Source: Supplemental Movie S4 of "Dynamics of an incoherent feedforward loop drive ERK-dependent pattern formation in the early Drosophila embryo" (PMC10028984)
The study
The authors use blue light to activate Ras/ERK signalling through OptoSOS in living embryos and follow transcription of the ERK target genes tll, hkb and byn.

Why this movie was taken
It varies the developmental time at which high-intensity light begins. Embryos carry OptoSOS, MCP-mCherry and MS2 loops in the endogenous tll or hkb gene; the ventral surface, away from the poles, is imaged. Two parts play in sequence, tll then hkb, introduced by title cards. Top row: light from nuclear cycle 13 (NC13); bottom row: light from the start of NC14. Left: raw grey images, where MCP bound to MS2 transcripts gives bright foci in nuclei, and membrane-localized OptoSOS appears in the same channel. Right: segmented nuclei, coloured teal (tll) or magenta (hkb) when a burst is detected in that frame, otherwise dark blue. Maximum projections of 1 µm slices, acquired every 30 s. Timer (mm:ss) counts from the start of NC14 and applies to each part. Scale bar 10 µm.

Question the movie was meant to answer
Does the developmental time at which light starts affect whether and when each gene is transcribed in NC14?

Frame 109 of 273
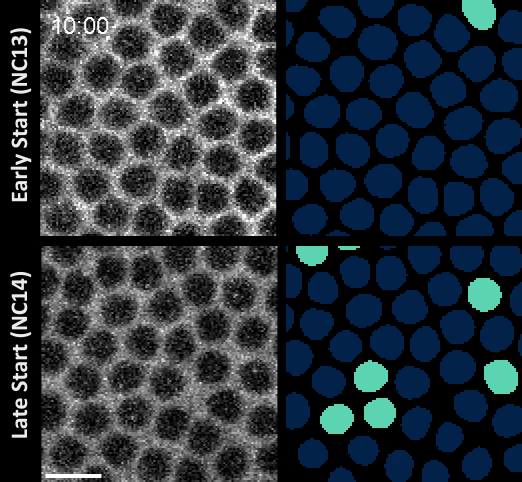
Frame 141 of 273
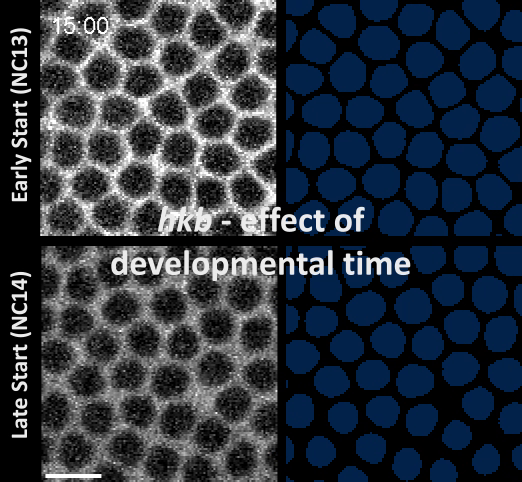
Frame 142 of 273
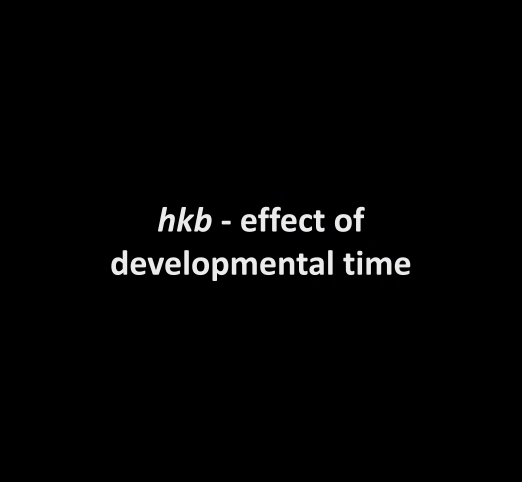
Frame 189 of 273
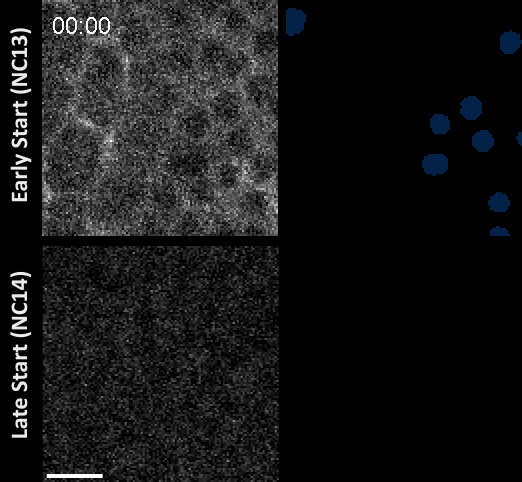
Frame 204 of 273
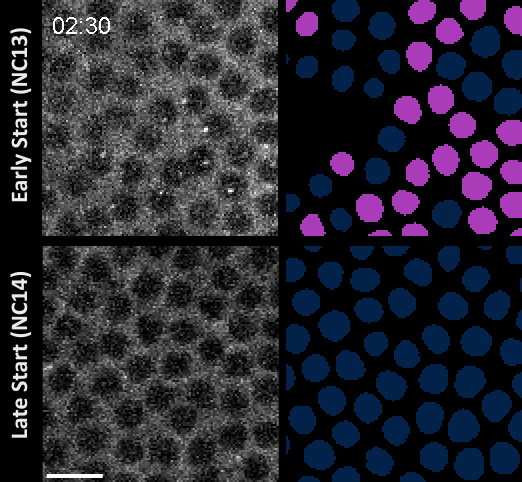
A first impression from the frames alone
Tll shuts off across the population under continued light while hkb keeps bursting. Seen: early-start tll falls to one nucleus at 10:00 and stays silent from 11:30. Early-start hkb still has about 15-19 active nuclei at 10:00-11:00 and about nine of 50 at 14:00. If ERK drive or transcription had failed generally, both genes should stop. Inference: tll may be closed by a gene-specific repressor, possibly itself induced by ERK. Other explanations are different decay thresholds or loss of a tll-specific activator. The comparison is between different embryos.

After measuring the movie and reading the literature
Both genes fade; tll only somewhat sooner
In the two embryos compared, the gene tll falls silent by about 11.5 minutes of cycle 14 under continued light while hkb still fires in a fifth of nuclei, but the authors' multi-embryo plots show both genes winding down over the same quarter hour, with hkb only slightly later.

In the early Drosophila embryo, Ras/ERK signalling lifts Capicua repression from tll and hkb. The first reader noticed that, with light left on, tll falls silent while hkb keeps firing, and suggested a repressor dedicated to tll, possibly Hkb.

Three tests that would decide the cause are missing: an ERK readout at shut-off, both genes in one embryo, and removal of a repressor. The cause is therefore untested here.

What is seen holds for one embryo per gene. Early-start tll drops from 32 of 40 nuclei at 5:00 to 1 of 41 at 10:00 and none from 11:30. Early-start hkb is 16 of 48 at 10:00 and 10 of 48 at 14:00. Foci measured without the masks agree: at 10-12 min 5% of tll nuclei (the noise floor) against 24% for hkb, though that detector is only moderately sensitive. Nuclear background is steady, and displayed OptoSOS around tll nuclei keeps rising, with unknown display scaling.

The movie exaggerates the contrast. In the paper's averages of this experiment, both genes are near 25% at 10 min and hkb is only somewhat higher by 14 min (Fig 3C, by eye). With light from NC10, about 14% of tll and 21% of hkb nuclei are bursting at 10-15 min and both are near zero at 15-20 min under high light. Under low light hkb does tail for longer, so some gene difference is real.

The lower rows bear on the proposed repressor. tll lit from the start of NC14 also ends by 14 min, while the matching hkb embryo never has more than 2 bursting nuclei. Hkb is thus unlikely to be needed to end tll. Whether tll ends by a developmental clock is less clear: the late-start embryo reaches half-off at 8.4 min against 7.1, which a fixed pulse after onset would also give. The averaged curves, half-off near 9-9.5 min in both, favour the clock. Tll acting on itself, or another fast repressor, is not excluded.

The paper already plots both declines and calls them loss of input sensitivity of both genes, as at the normal pole. Clark et al. report in wild-type embryos that tll fades by stage 6 while hkb persists weakly, and infer that Hkb indirectly supports tll. What remains is a few minutes' unremarked lag of hkb behind tll.

I rate the finding real in these embryos but ordinary. Imaging both genes with an ERK reporter in one embryo would show whether the lag is gene-specific.

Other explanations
1) Hkb as the ERK-induced repressor of tll: under 5% as a requirement. In the matching late-start hkb embryo at most 2 nuclei burst at any timepoint (Fig 3C a few percent), yet late-start tll ends. Tll and hkb were not seen in the same embryo.
2) Another fast ERK-induced repressor, including Tll itself, or a fixed pulse after onset: about 15%. For: the later half-off of late-start tll. Against: similar mean half-off in Fig 3C, and tll bursting in most nuclei through NC11-14 under light from NC10 (Fig 2C).
3) ERK falls in NC14 and hkb tolerates less: about 10%. Displayed OptoSOS rises, but ERK downstream is unmeasured; miniCic was imaged in early NC14 only. hkb needs more cumulative ERK than tll to start, which sits poorly with this.
4) A gene-specific activator loss or decay: about 30% as a contributor to the small lag; overlaps the main reading.
5) Embryo-to-embryo difference: about 50% that it makes most of the 10-min contrast, as the means there overlap.
6) Detection artefact: under 5%, since raw foci follow the masks, though the detector is only moderate.

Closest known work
Nearest: PMC10028984 (source, opened): same genes and light; plots both declines and calls them loss of sensitivity. Left over: only the unremarked small lag of hkb behind tll.
PMC10065802 (Clark et al. 2022, opened at passages): wild-type embryos, fixed HCR; tll and hkb transcripts peak around stage 5.2 and decline, tll fading by stage 6, hkb persisting at low levels after gastrulation. Same order; differs in endogenous signal and mRNA rather than bursts. It infers indirect cross-activation, not repression, of tll by Hkb, and possible repression of tll by Dichaete.
With that, nothing is clearly new in kind.
PMC13252119 (2026 preprint, opened at passages): transient ERK gives transient tll; not shut-off under sustained light.
PMC2760955 (opened, my search terms gave no match).
PMC10482391 (published version): not in the open collection. Keenan et al. 2020 and 2022: known only as cited; not found by search.

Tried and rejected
Laplacian spot detector: nearly every nucleus positive because of edges and noise; replaced by a band-pass with deeper erosion. The latter on Movie S2: mostly near its own 5% floor; no conclusion. Bleaching, dimming, held frames: none explains the loss. Hkb as required tll repressor: contradicted by the late-start rows. A strict NC14 clock from the movie alone: weakened, because late-start tll half-off is 1.3 min later. hkb half-off from the movie: too uncertain (7.7-12.1 min) for a precise lag.

